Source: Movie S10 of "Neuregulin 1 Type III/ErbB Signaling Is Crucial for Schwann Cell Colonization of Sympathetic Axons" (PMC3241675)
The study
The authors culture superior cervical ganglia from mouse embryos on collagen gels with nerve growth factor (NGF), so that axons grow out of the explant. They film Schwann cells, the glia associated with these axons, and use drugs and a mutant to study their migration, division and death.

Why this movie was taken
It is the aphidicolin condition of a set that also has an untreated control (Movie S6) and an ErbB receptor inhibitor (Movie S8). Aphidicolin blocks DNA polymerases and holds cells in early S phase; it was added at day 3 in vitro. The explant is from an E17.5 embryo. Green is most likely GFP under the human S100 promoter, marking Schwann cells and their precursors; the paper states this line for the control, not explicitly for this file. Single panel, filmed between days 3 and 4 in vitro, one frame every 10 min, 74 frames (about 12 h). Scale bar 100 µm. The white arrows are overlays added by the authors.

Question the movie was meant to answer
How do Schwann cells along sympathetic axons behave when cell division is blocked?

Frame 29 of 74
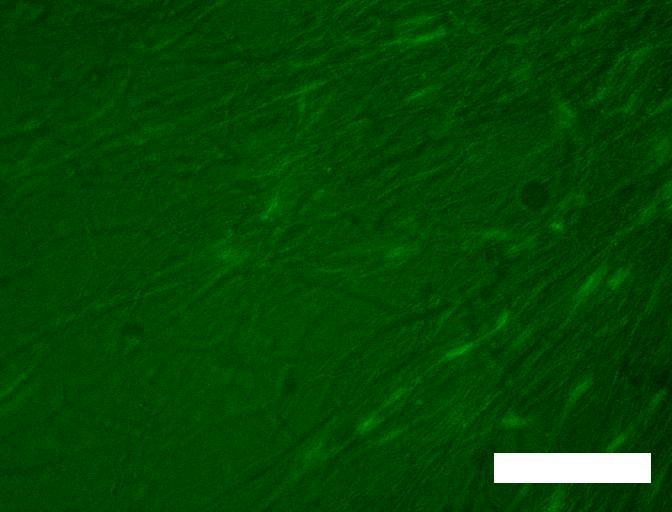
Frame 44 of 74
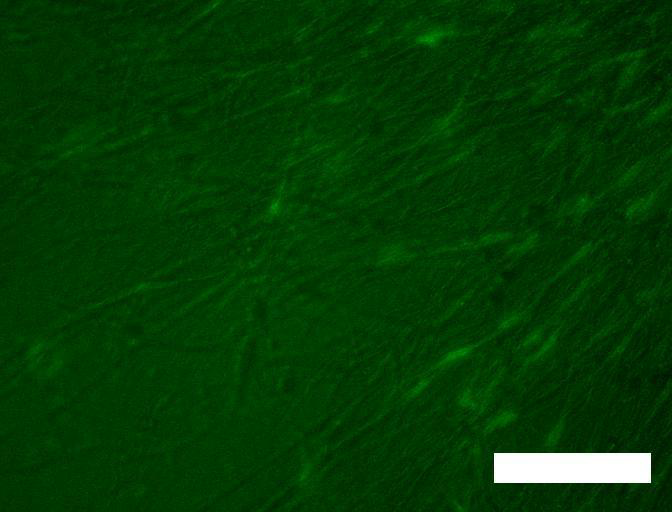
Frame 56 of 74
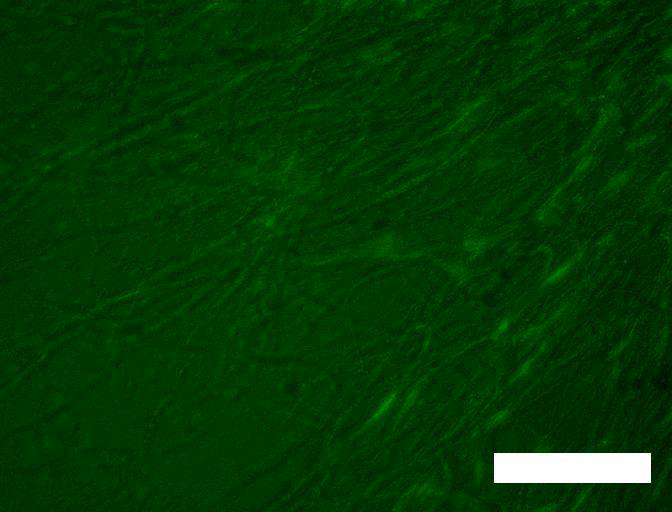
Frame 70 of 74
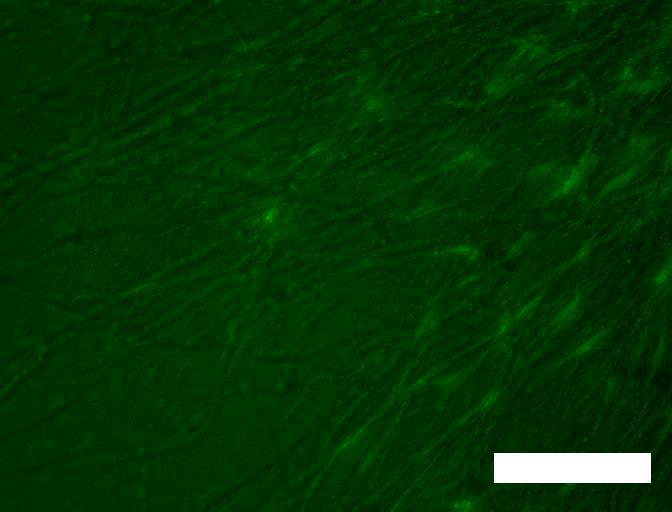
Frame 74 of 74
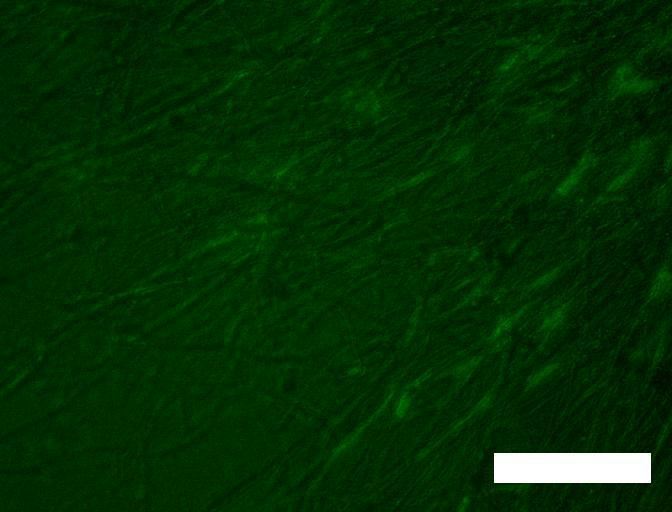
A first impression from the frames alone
Axon grain comes to look like a star converging on a stationary labelled cell after two cells meet there. Seen: early on, the grain here looks faint and nearly parallel. Around frames 26-32 a steeply moving labelled cell and a blurred, outward-shifting cell come together at this place. From about frame 40 to the end, fine lines look fan-shaped or radial around the bright spot. The notes follow the cell but not this change in the fibres. Inference: the glial cells may pull on axons or gel and gather neurites into a node (traction or zippering), or they may stop at a pre-existing axon crossing. If the fibres really reorganised, the glia would be shaping their own track and not only following it, with division blocked. A slow focus change or new axon growth could give the same look.

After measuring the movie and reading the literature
Star of nerve fibres sharpened where axons already met
At one place in one film, a fan of nerve fibres becomes clearer beside a parked glial cell, but some fibres already pointed there before two glial cells met, so the film does not show that the glia pulled them together.

First the limits. This is one site in one movie. Axons carry no label, there is no z-stack and no glia-free explant, so cause and mechanism are untested.

The reader saw a star of fine fibres form around a parked Schwann cell after two labelled cells met. The star is real. In time-averaged images a fan of fascicles on the outward side of mid-field is plainer late than early. Best radial order near it rises from 0.09-0.12 in frames 3-23 to mostly 0.13-0.19 later. Contrast also improves elsewhere, so I degraded late frames to early contrast: the score stayed at 0.149-0.155, against a mean near 0.11 for real early frames. A focus change remains possible.

The proposed order of events is not supported, though it is not fully excluded. Before the cells meet at frames 26-32, 4 of 5 fits place the fibre focus within 4 px of its later range (one weak); the fifth fails. All 6 early samples stand 2.3-3.4 standard deviations above other places, and 3 of 6 are the field maximum. Later, more pixels are oriented, but no larger share points to the focus. Fascicles appear one at a time from about frame 10 to 40. I infer that an existing crossing fills in by growth and bundling.

One measurement speaks the other way. At a fixed point, (255,265), the score is 0.050-0.088 in 6 of 6 samples up to frame 23 and 0.118-0.164 in 12 of 12 from frame 27: a step close to the meeting. Two other fixed points do not show a lasting step then. Some fibres also shift by 10-20 degrees near the node, and a GFP-negative process sweeps past. A cell contribution therefore stays open.

The cells fit poorly as a hub. A labelled cell was there from frame 4 to 25; the later bright cell rests about 26 um from the focus. Debris in nearby gel hardly moves, against collagen traction.

No clear repeat was seen in 5 other movies. Untreated S6 reaches similar scores, with cell bodies contributing; the ErbB-inhibitor movie S8 scores lower.

The paper uses this movie for migration under aphidicolin and does not discuss fibre rearrangement; Figure 1 shows branching fascicles. The nearest work opened is axon zippering in olfactory explants. I conclude: visible change partly confirmed, glial causation not supported, modest interest.

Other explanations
1) Slow focus drift or rising visibility of fibres already there: ~17% as sole cause, likely a contributor. For: contrast also rises 1.7x in the left control and 1.4x in empty gel. Against: contrast matching leaves most of the gain. Focus itself was not tested and cannot be excluded. 2) Glia or unlabelled cells gather or zip axons at the node: ~17%. For: the step at frame 27 at one fixed point; a dark GFP-negative process sweeping from 115 to 95 degrees at frames 20-38; fibres shifting 10-20 degrees at 40 px; lower scores in the ErbB-inhibitor movie S8, one movie only. Against: a focus already fitted at 13-23; a labelled cell at the site from frame 4 without the later fan; main fascicles at 60-85 px keep their angle. No glia-free test exists here. 3) Traction deforming collagen: ~4%. Against: debris static to 1-2 px, but 65-120 px away and perhaps at another depth.

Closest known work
Nearest opened: PMC5478281 (Smit et al. 2017, read at passages): embryonic mouse olfactory explants; axon networks coarsen over hours by shaft-shaft zippering set by adhesion and tension, without direct growth-cone involvement; the Fig 1 legend mentions a travelling ensheathing cell. Same: explant axon network bundling over hours with glia near. Differs: olfactory axons, zippers resolved and forces estimated. Left as new: only that a sympathetic explant on collagen under aphidicolin shows one sharpening axon fan beside Schwann cells (1 site, 1 movie), with no mechanism shown. PMC3241675: source, opened. PMC3445819: same assay, GDNF study, opened at passages, migration only. PMC4699001: axon zippering abstract, not opened. Searches for glial traction or glia-driven bundling gave no direct match.

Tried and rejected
Stage drift (at most ~2 px). Gel contraction nearby (debris static). Contrast alone. Not settled: onset timing, because the answer depends on the measure. The fixed point (255,265) steps at frame 27; the best-near-node score goes 0.159 at 27, 0.116 at 31; the fitted focus is there by 13. The frame-3 focus fit failed. Checks (first radial map) and 33 (first contrast match and fibre count on arcs) returned no output; the radial map and contrast match were rerun (8, 39), the fibre count was not, so nothing is claimed from it.

